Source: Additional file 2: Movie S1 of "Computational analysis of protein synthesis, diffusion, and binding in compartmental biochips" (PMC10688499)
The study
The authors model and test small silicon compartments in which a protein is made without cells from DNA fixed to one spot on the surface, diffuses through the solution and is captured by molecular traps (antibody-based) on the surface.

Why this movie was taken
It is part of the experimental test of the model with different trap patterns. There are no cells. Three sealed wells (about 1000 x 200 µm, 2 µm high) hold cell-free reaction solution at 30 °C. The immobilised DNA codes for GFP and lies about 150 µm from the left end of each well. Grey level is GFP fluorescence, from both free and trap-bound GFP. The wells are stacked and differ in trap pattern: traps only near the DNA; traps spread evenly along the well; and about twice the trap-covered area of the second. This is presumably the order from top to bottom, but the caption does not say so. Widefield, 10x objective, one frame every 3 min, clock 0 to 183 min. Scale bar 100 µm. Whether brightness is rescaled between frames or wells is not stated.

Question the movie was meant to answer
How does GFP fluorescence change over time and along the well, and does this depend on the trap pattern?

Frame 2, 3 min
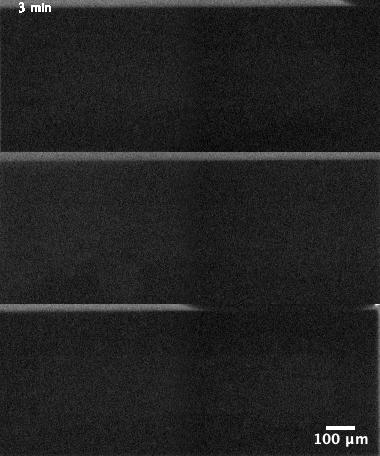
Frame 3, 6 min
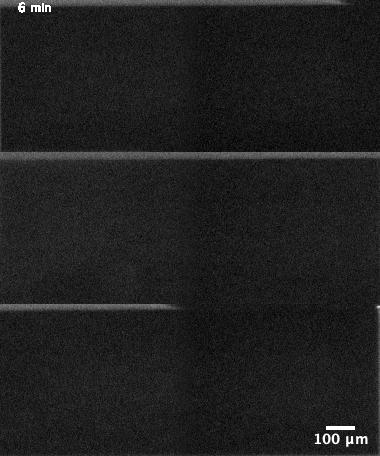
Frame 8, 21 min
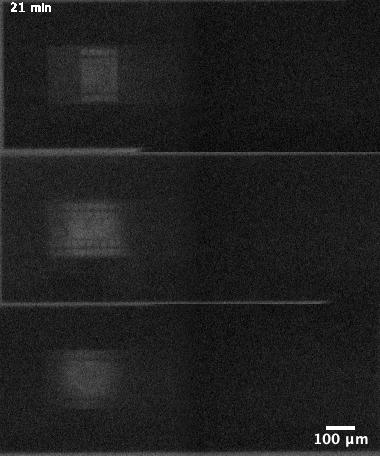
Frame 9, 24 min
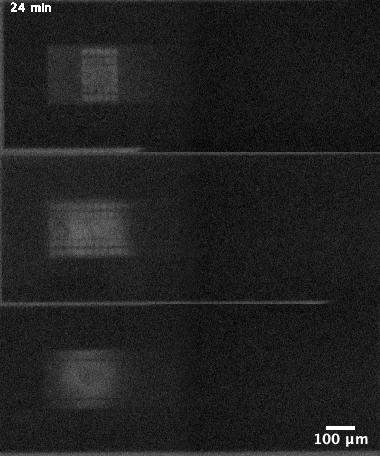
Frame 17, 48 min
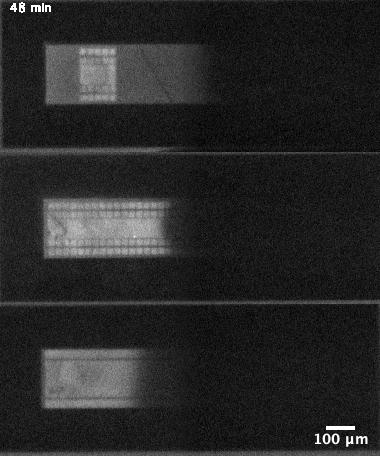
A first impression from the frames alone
GFP gets past the local traps long before they stop loading. Frames: by 18-21 min dim GFP already reaches the left end wall and extends right of the block, yet the block keeps brightening several-fold afterwards. Established knowledge: GFP crosses a 2 µm depth in well under a second, so it should meet the surface many times while crossing tens of µm of traps. Inference: capture cannot be complete on contact even when sites are free. Candidates are a slow antibody on-rate, GFP whose tag or epitope is not yet accessible, or mRNA that diffuses out so that some GFP is made outside the block. The last would make the effective source wider than the DNA spot, which matters for any model with a point source of protein.

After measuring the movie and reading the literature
Early GFP leak is ordinary slow, patchy capture
In one well, GFP gets past the patch of capture molecules while that patch is still brightening; slow capture, together with capture sites that also seem to lie outside the patch, can explain it, and the paper's own simulation already contains both.

Not tested, and not testable here: bound against free GFP, mRNA position, and leakage in a well without traps. This is one well in one movie.

The observation is real in that well (1 of 1). GFP rises at the left end (6.8, then 12.0 grey levels) and right of the block (4.9, then 8.1) at 18 and 21 min, against about 1.5 outside the well, while the block goes from 20 to 104 by 48 min and 206 by 126 min. Sharp walls and a steady background argue against glare and rescaling. Whether block sites are still free at 21 min is likely but not proved: block minus flank is only a quarter of its final value, yet a reconstruction of the paper's model has the block mostly occupied by then.

That contact is not capture is sound but ordinary. The paper's parameters imply a capture length near 39 µm, and the DNA lies close to the block edges; a tenfold faster on-rate would nearly abolish the early leak in the model.

What was missed is that the right flank probably has binding sites too. From 48 to 90 min its front is sharp in 12 of 12 measurements, about 4 to 10 times narrower for its distance than free diffusion gives. Six of six block-only models fail (chi2 9.0-11.3), including wide sources and flow; models with outside sites reach 1.7-5.2. For the reader's own window, 18-36 min, this is an inference: the front is too weak or noisy then.

The supplement agrees in kind. Pattern I is described as traps only near the DNA but simulated with distribution #39, about half-density traps elsewhere. It does not agree in detail: I find about one third of the middle well's signal behind the front, measured fronts are sharper than my reconstruction, and no single reconstruction matches the flank ratio both early and late. The lower well, with most traps, also has a blunter front than the middle one.

The mRNA idea is weaker than the reader hoped but open. It cannot replace outside sites. It improves the fit if trap depletion near the DNA is narrow (4.20 to 3.06) and adds almost nothing if depletion is broad (1.85 to 1.74). The nearest paper opened, PMC8023806, reports mRNA diffusing at about 12 µm²/s, translation localised in the brush, and GFP-HA spreading hundreds of µm over antibodies.

Verdict: confirmed observation, ordinary explanation already in the paper's model. The practical lesson is that the pattern I flank should not be read as trap-free. Purified GFP in wells with and without a block would decide it.

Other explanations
A. mRNA diffuses out and widens the protein source. AGAINST my reading: with depletion limited to 60 µm, a free source width improves the upper-well fit (4.20 to 3.06), and without depletion 4.98 to 3.27. FOR my reading: with broad depletion width adds little (1.85 to 1.74); point + depletion beats wide source without depletion in the middle (3.78, or 5.75 with depletion at most 60 µm, against about 7.0) and lower wells (2.29 against 3.50). With block-only traps a wide source fails (10.3). So it can contribute but cannot replace outside sites. About 15% that it matters.
B. Traps only in the block, flank GFP all free. Gives some leak, but 6 of 6 variants fail the front (9.0-11.3). About 10%.
C. Flow after sealing sharpens the front. Tested: block-only + flow 10.5, wide + flow 9.0, the latter the best block-only variant but still poor; constant drift only. About 5%.
D. Delayed epitope or chromophore maturation. Untestable here; not needed. About 10% as a modifier.
E. Block already full by 20 min. Block minus flank is only 25% of its final value at 21 min, against this; but my reconstruction of the paper's pattern puts block occupancy at 70% about 10 min after onset and 98% by 20 min, so free sites at 18-24 min are not proved. About 15%.
F. Glare or display artefact: walls are sharp and background steady. About 2%.

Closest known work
PMC10688499 (source, opened): same well; its finite on-rate and half-density outside traps already give a leak. PMC8023806 (opened; same laboratory): nearest independent result. GFP-HA fusion from DNA brushes spreads hundreds of µm over anti-HA antibodies, D 67 ± 9 µm²/s, trapping slows the front at low gene dose; nascent mRNA reaches surface ribosomes with D about 12 ± 2 µm²/s; translation is localised in the brush. Same: incomplete capture by nearby antibodies. Differs: TIRF, different fusion, no isolated block in a sealed well. PMC9300835 and PMC4642736: seen in search only, not opened. Reference 26 not found in PMC. Left as new: only the early-time numbers and the front sharpness in pattern I.

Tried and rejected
Checks used wrong rows for the wells; redone in a check. A check fits were poorly converged with source fixed at px 97; replaced by checks (two starts in a check agree). My earlier statement that free diffusion is six to ten times broader used one reference time; redone at matched times: about 4 to 10 times. My earlier claim that a wide source is worse than depletion holds only with broad depletion; corrected. Early decay lengths mix source, diffusion and capture and were not used for an on-rate. Bound/free split of the right flank at 21 min varies from 7 to 43% free among outside-site fits, so no split is claimed. Flow tested and rejected as a replacement for outside sites.

